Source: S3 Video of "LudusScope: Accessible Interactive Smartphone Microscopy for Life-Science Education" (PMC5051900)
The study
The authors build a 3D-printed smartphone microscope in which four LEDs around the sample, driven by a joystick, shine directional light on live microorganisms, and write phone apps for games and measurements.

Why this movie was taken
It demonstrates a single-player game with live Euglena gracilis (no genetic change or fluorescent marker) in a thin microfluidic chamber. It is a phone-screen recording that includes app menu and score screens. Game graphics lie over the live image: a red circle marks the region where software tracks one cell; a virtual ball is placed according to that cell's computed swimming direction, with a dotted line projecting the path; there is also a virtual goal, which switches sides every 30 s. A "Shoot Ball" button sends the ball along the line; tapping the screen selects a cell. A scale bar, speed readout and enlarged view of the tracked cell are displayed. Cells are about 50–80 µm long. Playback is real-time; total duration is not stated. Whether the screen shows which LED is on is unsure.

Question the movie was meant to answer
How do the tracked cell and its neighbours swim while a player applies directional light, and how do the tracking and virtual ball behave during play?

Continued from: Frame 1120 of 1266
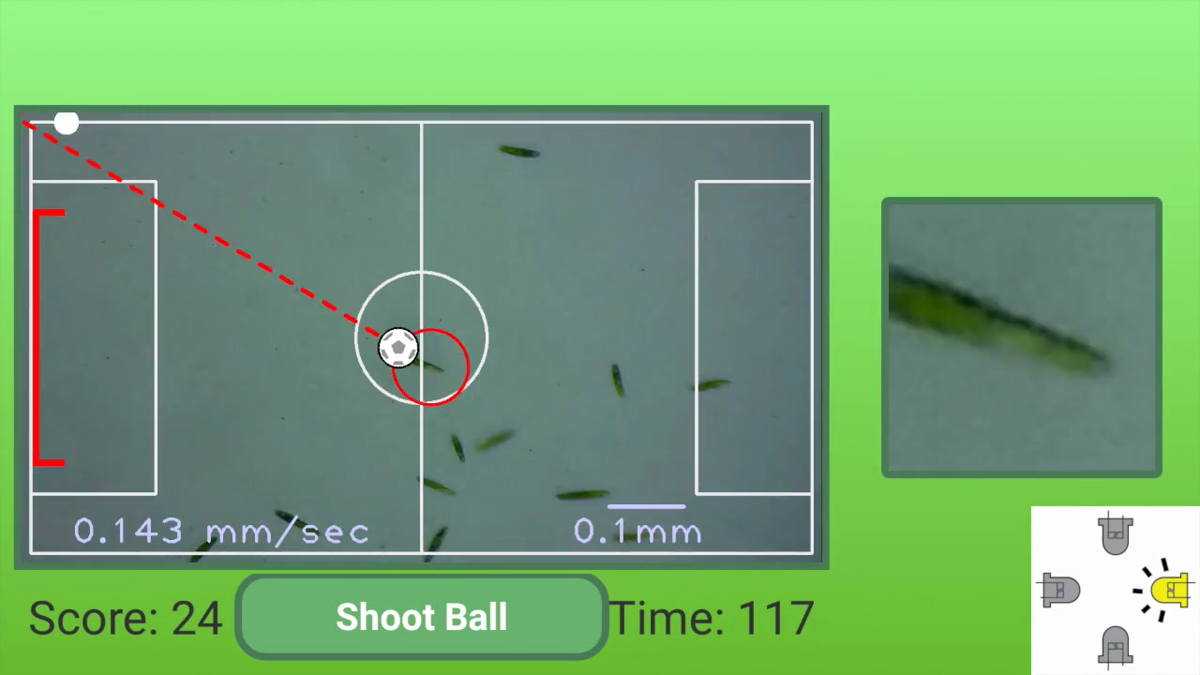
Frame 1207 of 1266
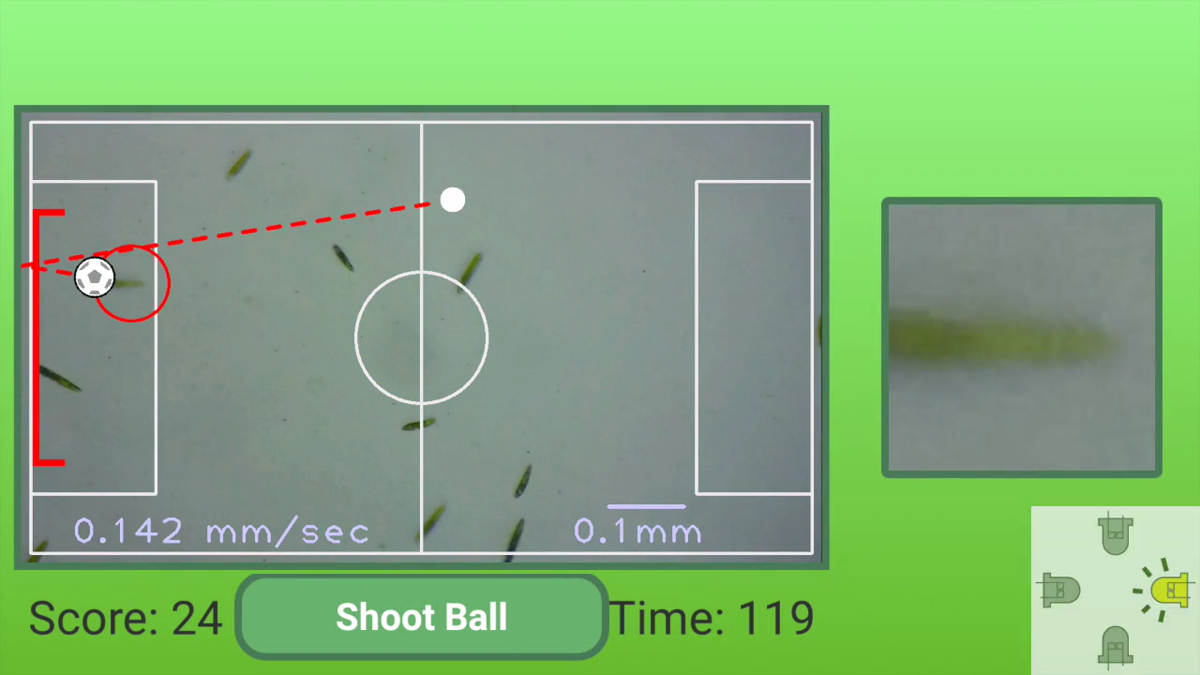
The *Euglena* pivot again in the second after the sudden darkening, large swings of the body axis roughly doubling in frequency (from about 16% to 31% of measurements) before falling back. This second bout after a darkening makes a photophobic response to a real light change likely; the field's slow recovery over about a second is then the camera adjusting.

Several cells leave the bout on new courses. The tracked cell travels about 400 µm and its path eases from roughly 25° off the displayed light axis to about 5°, its body following. A cell climbing crosswise curves to about 45° away from the LED. Another near the upper edge first edges toward the LED, then pivots and descends obliquely away, and a third that had been climbing reverses to descend. All the cells followed finally move away from the displayed LED, as negative phototaxis predicts, but five of seven also move toward the lower edge, crosswise to it. Either alignment is incomplete or light now also comes from the opposite side, so the icon alone cannot fix the direction they are avoiding.

The dark cell near the goal holds about 30° without correcting. The final stillness is a frozen view, not halted swimming.

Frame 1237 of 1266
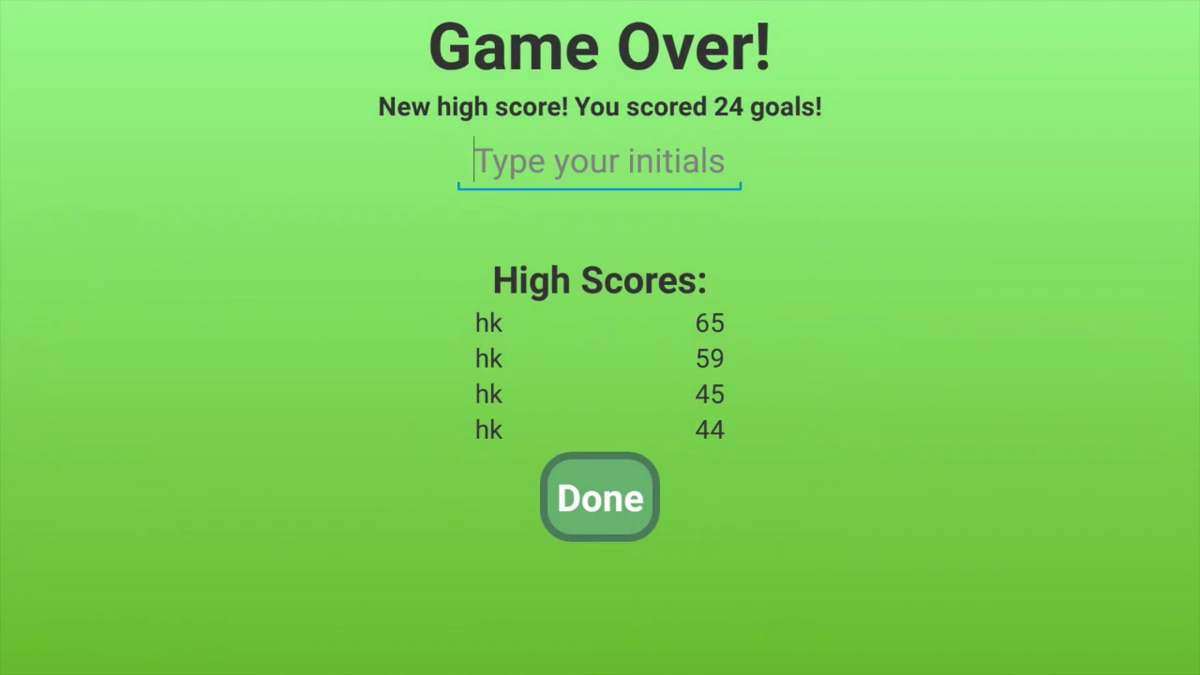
The *Euglena* have passed out of view behind the score screen, so nothing more can be learned about their steering. They are probably still swimming in the chamber. The LED diagram fades with its icon still lit, so its disappearance does not show the light going off, and any step-down response would be unseen.

The final score of 24 is a poor measure of phototaxis. Each goal added five and points were lost between goals, so it is not a count of 24 goals as the screen says. It also combines the player's timing and choice of cell with a projected line that sometimes followed body shape, as in the kinked cell, rather than travel, and about 80 s of play were cut.

What the movie supports is a majority bias away from the lit LED, together with bouts of pivoting just after two abrupt darkenings that probably mark LED switches. Wobble, differing depth, an icon that does not keep exact time with the light, and cells swimming toward the LED blur it. The underlying steering through PAC, cAMP and the flagellum comes from other work and was not tested here.

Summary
*Euglena gracilis* swims with an anterior flagellum. Other work shows that as the cell rolls, its eyespot shades a photoreceptor containing the blue-light-activated cyclase PAC, so small flagellar corrections add up to a turn. Here, cells first cruised on mixed courses at about 0.08–0.12 mm/s with no LED icon lit (frames 94–154). At about 3 s the field darkened abruptly and most cells pivoted sharply over the next seconds (frames 157–280); the LED icon lit about 1.5 s later, and by then nearly all were moving away from that LED. From about 12 to 25 s (frames 442–811), one bent cell stalled, flexed and then swam off at about 0.13 mm/s, while two others swam toward the light. At about 30 s the light appears to have switched to an LED at right angles, and both visible cells turned away from it (frames 955–1000). The recording then jumps from 32 to 116 s. After another abrupt darkening the cells pivoted again, then moved away from the displayed LED, many also crosswise to it (frames 1120–1207). Overall, negative phototaxis appeared as a bias, mixed with probable photophobic turning, helical wobble and individual differences.

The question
Partly answered. Tracked cells and neighbours mostly swim away from the lit LED, best shown by the change from mixed to shared courses (frames 157–280) and by gradual bends over one to three seconds (835–952, 955–1000). The last bends (1120–1207) are less clear, because an abrupt darkening under an unchanged icon suggests an unshown light change. The icon is an imperfect clock: it lags the first field step, and its grey period at frames 622–733 has no matching step. Cells swimming toward the LED (598, 811–835, 1117) show that the response is not uniform. Few cells, uncertain light timing, no unlit control and the cut prevent a firm causal claim. Tracking works for straight cells: the projected line matches real travel by frame 952. It follows body shape in the bent cell (442) and swings more than the path at 742. After shots, the circle and ball leave the cell, so speeds are stale (286, 748, 1000).

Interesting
1. Cells pivot in bouts just after abrupt field darkenings: large axis swings rise from about 11% to 34% of measurements after frame 154 and from 16% to 31% after frame 1117, then subside. This probably is a photophobic response to LED switching; PAC is needed for the response to increasing light [PMC8911436]. The bouts are clear, but the light change is inferred from the field, and its sign is unknown. Logged LED switching with sham switches, then PAC knockdown, would test it.

2. Two cells swim toward the LED at about 0.13–0.17 mm/s without turning back (598–742, 811–952). They may be less sensitive, adapted, or positively phototactic, as *Euglena* is in weak light [PMC11588070]. The behaviour is clear; the explanation is a guess. Repeatedly testing the same cells across intensities and prior exposures, recording swimming depth, would separate these.

3. One cell stays bent or hooked yet regains cruising speed (frames 442–811). Flagellar propulsion may work independently of pellicle deformation. The bending is clear; its cause is not, and joined daughters remain possible. High-speed imaging of the flagellum and pellicle strips, with longer tracking for separation, would test this.

